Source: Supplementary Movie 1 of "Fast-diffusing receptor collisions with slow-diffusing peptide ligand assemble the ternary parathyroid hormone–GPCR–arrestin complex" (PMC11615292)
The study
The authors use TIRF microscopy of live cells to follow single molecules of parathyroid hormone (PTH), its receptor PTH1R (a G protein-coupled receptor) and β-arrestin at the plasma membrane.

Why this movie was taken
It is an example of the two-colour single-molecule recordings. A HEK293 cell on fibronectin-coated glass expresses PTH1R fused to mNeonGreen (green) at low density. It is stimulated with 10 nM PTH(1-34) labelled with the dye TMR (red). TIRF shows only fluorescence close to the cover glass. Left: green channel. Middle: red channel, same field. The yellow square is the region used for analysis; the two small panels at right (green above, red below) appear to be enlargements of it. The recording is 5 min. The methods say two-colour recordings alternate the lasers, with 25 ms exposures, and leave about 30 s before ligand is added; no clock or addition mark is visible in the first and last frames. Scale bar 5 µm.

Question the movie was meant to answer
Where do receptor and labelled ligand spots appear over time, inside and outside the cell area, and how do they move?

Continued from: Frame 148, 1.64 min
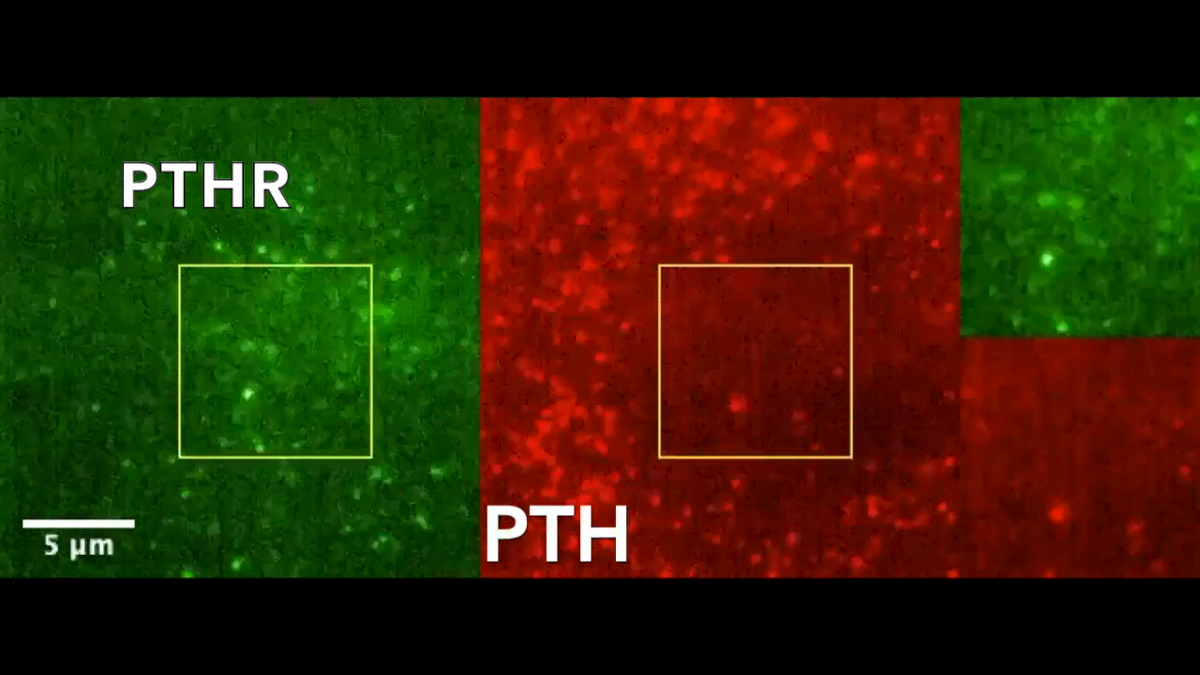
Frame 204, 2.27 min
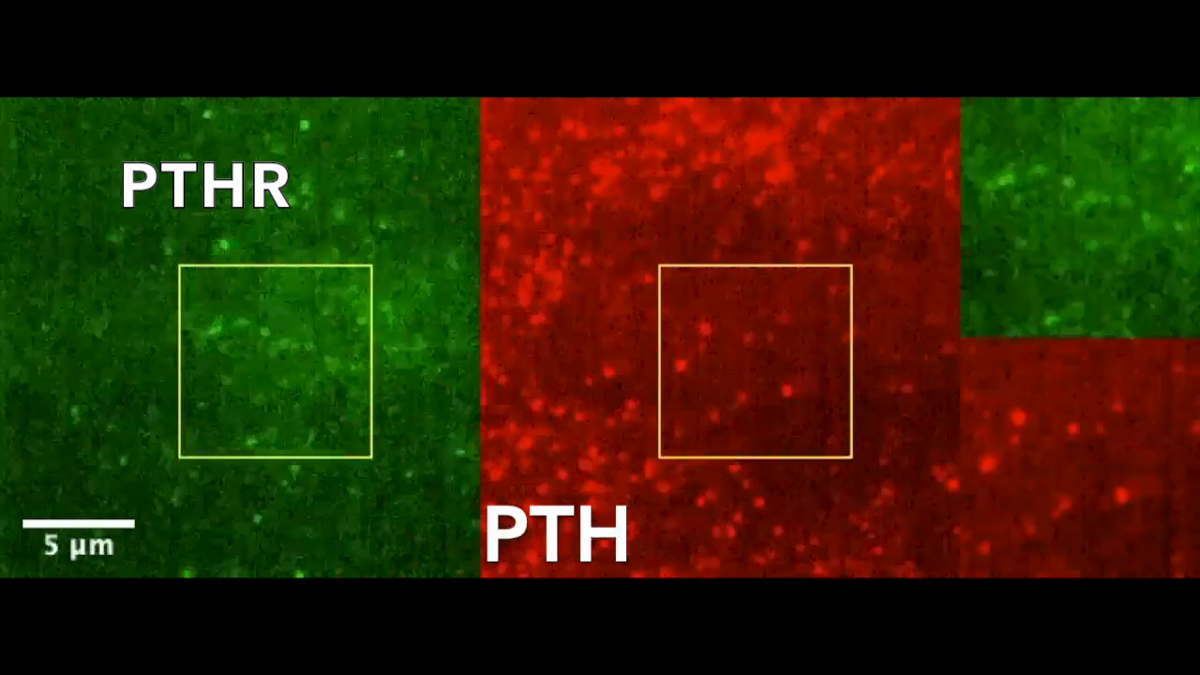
PTH(1-34) keeps visiting the adherent membrane without building up, about 100 s after it arrived. The analysis region holds about seven hormone spots on average, from as few as three to about eleven, and is near the top of that range by 2.27 min. Outside the cell centre TMR spots stay at about 0.5 per µm². These swings are no larger than expected for so few molecules arriving and leaving.

What stands out is that hormone beneath the cell stays in one place while it lasts. One bright spot in the lower part of the region is seen at the same position in most views from 2.17 to 2.27 min. The mNeonGreen signal over it is only a weak flicker, no convincing receptor, since that channel brightens slightly under hormone on bare glass too. Another hormone spot settles at the upper-right receptor site from 2.23 min, at first with no clear receptor on it.

The bright PTH1R spot seen near hormone at 1.64 min is gone by 1.74 min, so that encounter gives no evidence of a lasting complex. At 2.27 min faint hormone lies on or very near a short row of PTH1R signal, again possibly by chance. The lower-edge receptor patch keeps recurring without coincident hormone. The central PTH1R haze fades gradually, with no clear endocytosis.

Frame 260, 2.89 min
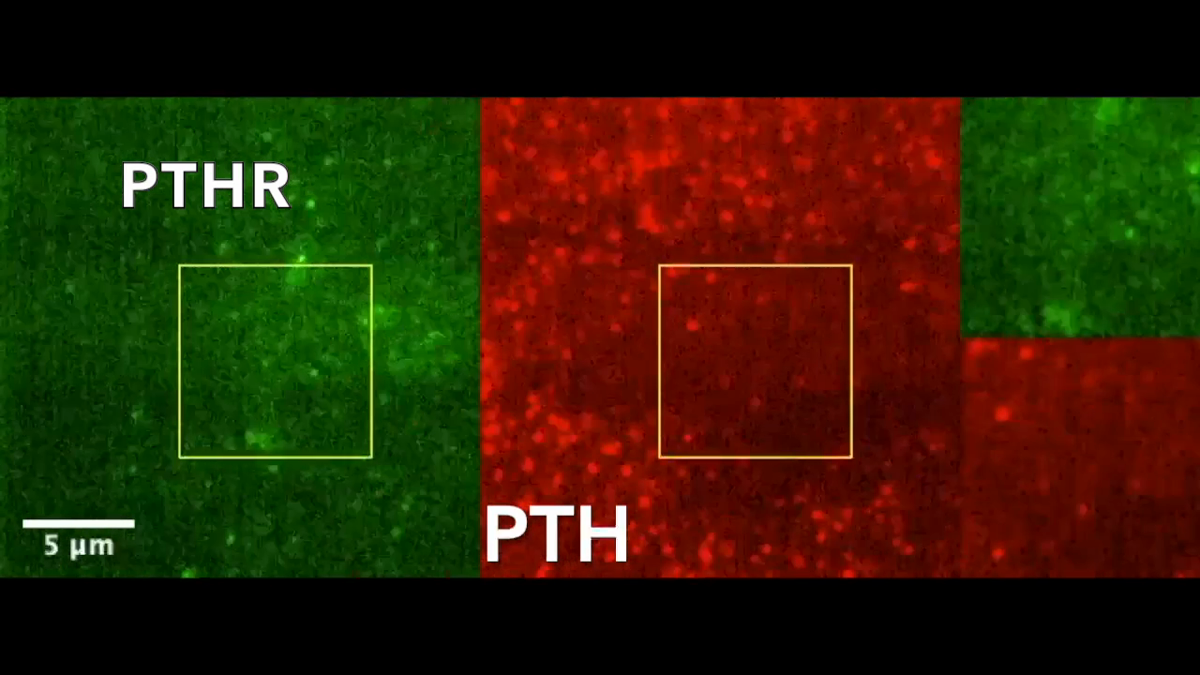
PTH1R now meets hormone that was already in place, at the receptor site near the analysis region's upper-right corner. Hormone had held there since 2.23 min; at 2.28 and 2.29 min bright PTH1R lies on it, within about 0.2 µm, and by 2.30 min hormone is gone and the receptor signal dims. A mobile receptor encountering stationary hormone fits this order, but the overlap lasts about a second and this site collects receptor anyway.

PTH1R repeatedly concentrates at a few membrane sites. The lower-edge site is occupied again from 2.48 to 2.68 min and at 2.89 min, and patches recur around the region's upper edge and at its upper-right corner. Both the lower-edge and the upper-right sites held receptor before hormone arrived, so hormone did not create them. Confinement zones, or vesicles moving in and out of the TIRF layer, could.

The near-overlap with a receptor row at 2.27 min does not last: by 2.37 min both are gone. A neighbouring hormone spot holds its place across those two views without a receptor partner, then disappears by 2.48 min, favouring a non-receptor site, though a bleached receptor remains possible. Outside the cell centre, hormone stays dense and keeps exchanging.

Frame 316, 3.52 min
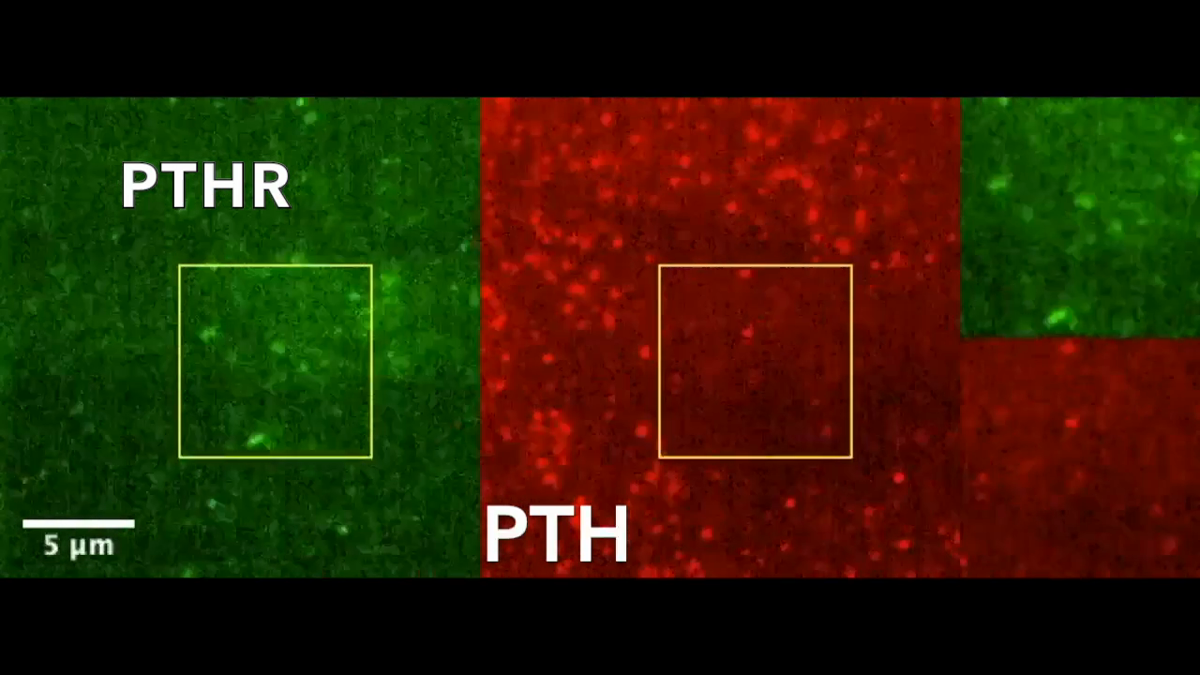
PTH1R and PTH(1-34) meet most clearly here, near the analysis region's upper left. Hormone settles at 2.91 min and holds its place; from 2.94 min receptor signal gathers on it, and at 2.95 min a bright PTH1R spot overlaps it within about 0.3 µm. The receptor is still bright at 2.96 min as hormone fades, and weak signals of both remain at 2.97 min. Held hormone first, mobile receptor second, fits an encounter at the membrane. Overlap this short could still be chance, since strong overlaps are hardly commoner in this region than mismatched times would give.

PTH1R gathers again at the lower edge from about 3.11 min and is bright now. Hormone visits this site from about 3.19 to 3.26 min while receptor comes and goes there, so it is not always without hormone. The persistent receptor haze still shows no clear endocytosis.

The hormone population is now thinning. Beneath the cell, counts slip from about seven spots to about five, with visits continuing near the lower corner. On the glass, density falls from about 0.5 to 0.4 per µm², most visibly beside the cell. Unlike the earlier dips, this runs through the whole half-minute, so loss now probably exceeds arrival, through dissociation, TMR bleaching or depletion of free peptide.

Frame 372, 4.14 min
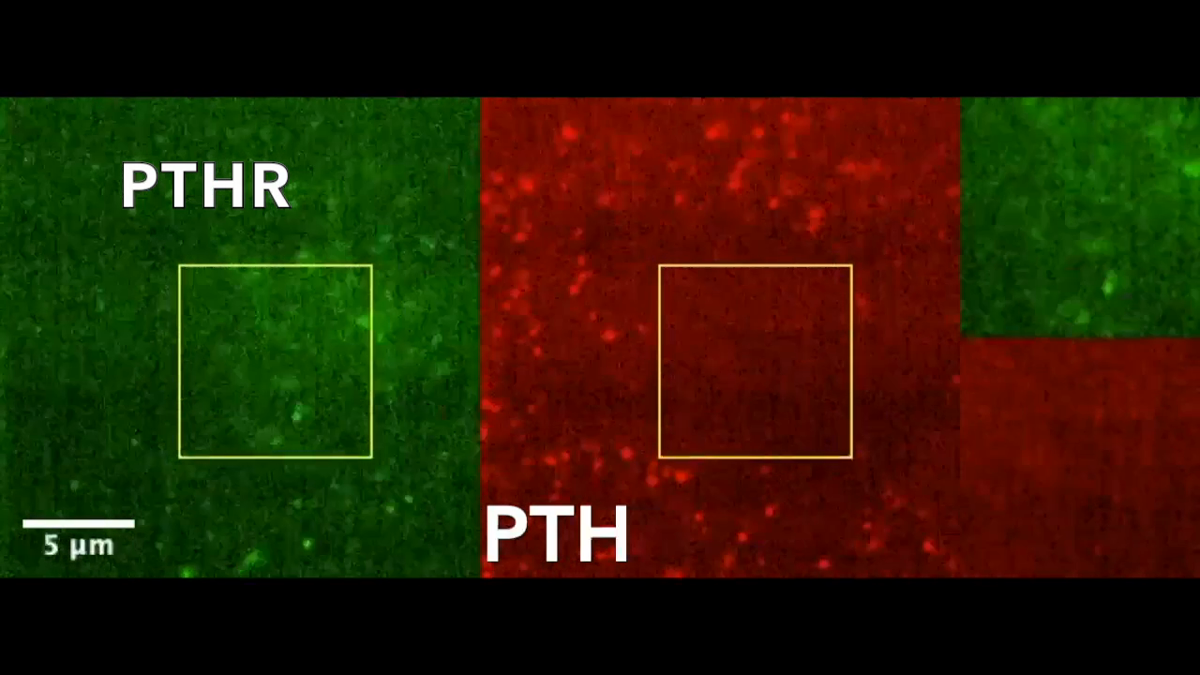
Surface-bound PTH(1-34) is clearly sparser, both around the cell and beneath it. On the glass, density drops to about 0.35 spots per µm², a third below its long plateau; the thin margins thin in parallel. The analysis region goes from about five TMR spots to one or none at 4.14 min, its emptiest since hormone arrived. Loss exceeds arrival, probably through dissociation, TMR bleaching or depletion of free peptide. The remaining spots are no dimmer than before, so whole molecules are disappearing, rather than the focus or TIRF illumination simply weakening.

Hormone and PTH1R overlap briefly once more, left of the region's centre. A receptor spot appears there at 3.66 min; hormone joins it at 3.68 min, within about 0.2 µm, and fades by about 3.71 min. A receptor spot is back at that place at 3.72 min without hormone. One hormone spot near the upper left stays in almost the same place from 3.73 to 3.83 min without a clear receptor partner, so it could be another brief non-receptor hold.

PTH1R leaves the lower-edge site around 3.67 min but is back at 3.76 min and from 3.96 to about 4.08 min, so the site keeps refilling. The patch in the lower half at 4.14 min is about 2 µm away, probably a different site. The receptor haze remains, so substantial endocytosis is undemonstrated.

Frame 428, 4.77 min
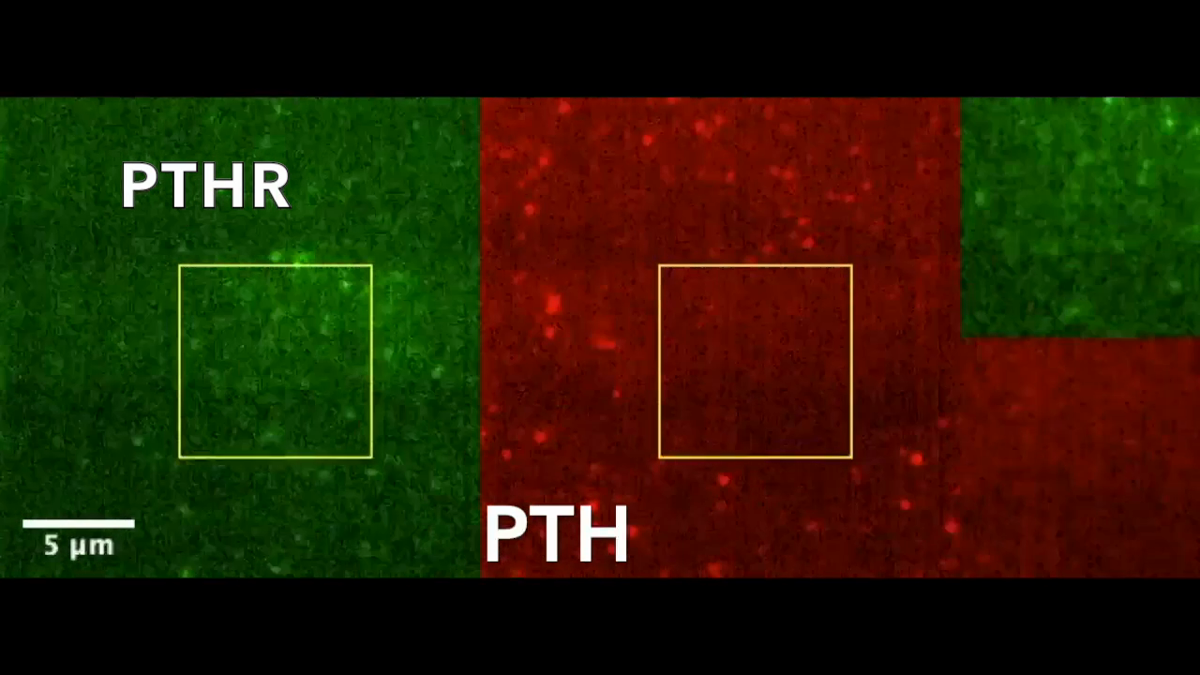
Surface-bound PTH(1-34) is in steady net decline around the cell. On the glass, TMR spots fall from about 0.3 to about 0.2 per µm², less than half of their earlier plateau, and those that still merged at 4.24 min are mostly separate by 4.77 min. Loss outpaces arrival, through TMR bleaching, dissociation or depletion of free peptide; these frames cannot rank them.

Hormone still visits beneath the cell, but rarely: the analysis region averages about two spots. A few are there by 4.35 min, some remain at 4.55 min, and almost none is clear now.

One PTH1R spot left of the region's centre barely moves from about 4.19 to 4.49 min, some 18 s, far longer than most receptor spots stay put. Receptor had lingered there briefly at 3.7 min, with hormone for a moment, but now no hormone lies on it; the nearest, about 0.7 µm away, soon leaves. It may be a receptor or small cluster in a confined zone, and visible hormone is not needed to keep it there, although a bleached ligand would be invisible. At 4.55 min hormone lies close to the lower-edge receptor site for a single view. PTH1R also concentrates around the upper edge without hormone, and its haze gives no clear evidence of endocytosis.

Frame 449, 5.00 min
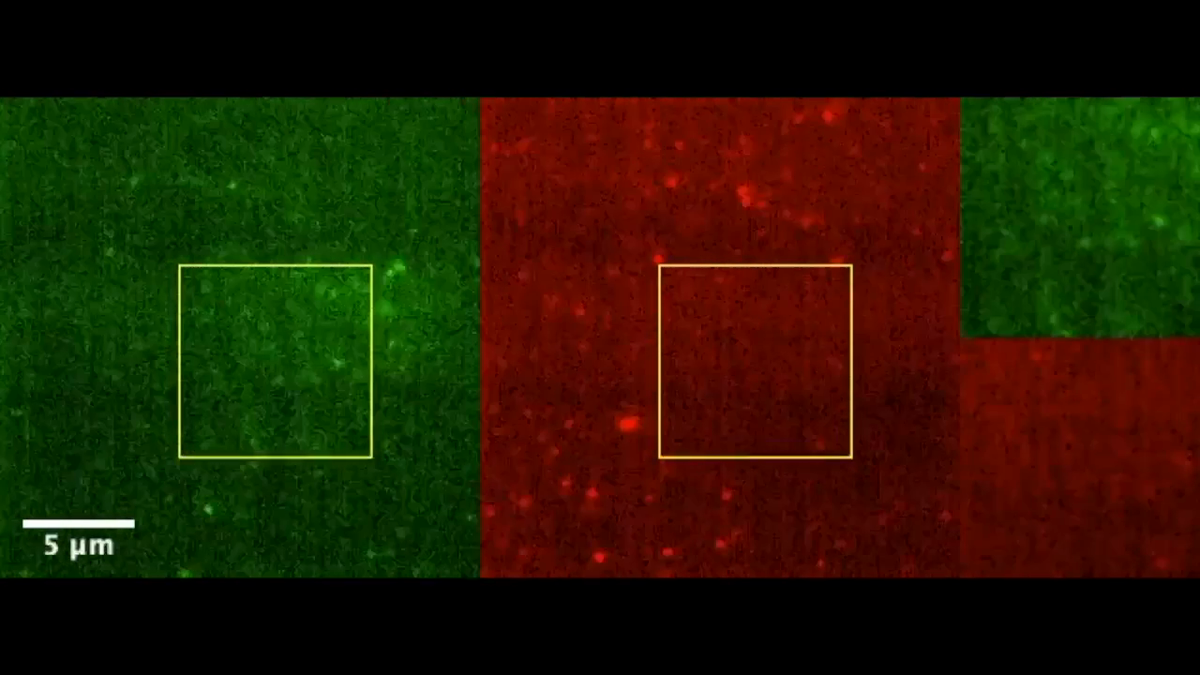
Surface-bound PTH(1-34) keeps declining as the recording ends. TMR spots around the cell still come and go from view to view, but these fluctuations ride on a falling level: about 0.15 per µm² remain on the glass, roughly a third of the plateau, and the thin margins have followed. Arrivals therefore continue, though they no longer replace what is lost.

Beneath the cell, hormone makes one more visit. A spot appears near the analysis region's upper left at 4.90 min and keeps its place until 4.97 min as several others join it, then nearly all are gone. The mNeonGreen signal under it is no stronger than the faint leak-through seen under hormone on bare glass. This favours a hold of a few seconds at a non-receptor site, although a bleached receptor would be invisible.

PTH1R reoccupies the lower-edge site around 4.82 and 4.97 min, without hormone, and a dim central haze remains.

Overall, hormone binds mostly where this cell shows few or no receptors, largely on glass, and what reaches the membrane under the cell is held in one place for seconds while most receptors move. The few receptor-hormone overlaps were brief. Delivery to PTH1R by such encounters remains possible, but these views show neither stable binding nor clear endocytosis.

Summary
PTH1R diffuses in the HEK293 membrane facing the glass, where TIRF resolves it as spots at the thin margins and haze toward the centre (0.00 min). Receptor signal fell strongly by 0.27 min, before visible hormone, and faded smoothly afterwards, so bleaching probably dominates. TMR-PTH(1-34) appeared abruptly at 0.60 min and reached a plateau within about 5 s: about 0.5 spots per µm² on glass, 0.4 over the cell's original thin margins, and only about 0.12 beneath the centre. The plateau held until about 3 min. Spot density then fell steadily to about a third by 5.00 min, through bleaching, dissociation or depletion of free peptide; surviving spots were no dimmer, so whole molecules were lost. A dim central haze of receptor signal remained, without clear endocytosis. In other HEK293 work PTH(1-34) drew arrestin to the membrane only within 8–10 min, and PTH1R redistribution was seen at 40 min [PMC5103873], so little endocytosis is expected here.

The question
Where spots appear is clear. PTH1R occupies the cell area (0.00 min), while hormone is densest on surface beyond the original outline, such as the upper left at 1.33 min, nearly as dense over the margins, and sparse beneath the centre. Hormone outside the outline cannot be explained by this cell's visible receptors. The movie's description calls it unspecific binding to the cover glass, which the analysis region was placed to reduce.

How they move is partly answered. Hormone beneath the centre stays put or vanishes: about half of the spots recur within 0.14 µm after 0.7 s and a quarter after 4 s, beyond chance, with no sign of spots sliding 0.3–1.8 µm. Receptor spots rarely recur in place, about a tenth after 0.7 s, apart from a few confined ones (4.19–4.49 min). Faster movement between views would be missed.

Receptor and hormone overlapped for a second or two at 1.17, 2.28, 2.95 and 3.68 min, and at 2.28 and 2.95 min the hormone was already held in place when the receptor came. A close-up movie from the same study shows a diffusing receptor meeting, then staying with, immobile hormone. In this movie strong overlaps hardly exceed chance, and weak ones also occur on bare glass through dye leak-through, so binding is suggested but not shown.

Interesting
PTH1R returns for minutes to the same places, notably the lower edge and upper-right corner of the analysis region, both occupied before hormone arrived. I am fairly sure of the recurrence but not the cause. In other single-molecule work PTH1R stayed monomeric with or without agonist [PMC12718132], so confinement zones or vesicles fit better than ligand-driven pairing; imaging clathrin or caveolin alongside would test it.

Hormone beneath the cell centre levels off within seconds of arrival, at about a quarter of the density outside. This favours fewer binding sites under the cell over slow entry through the cleft, though limited access with ongoing bleaching is not excluded. Inert dye-labelled peptide, receptor-free cells and passivated glass would separate these.

Receptor spots vanish from the margins while central haze persists. Unbleached receptor may replenish the centre, the margins may have lifted, or the haze may be partly autofluorescence. I have moderate confidence in the difference and little in its cause. A membrane marker, untransfected cells and FRAP would help.

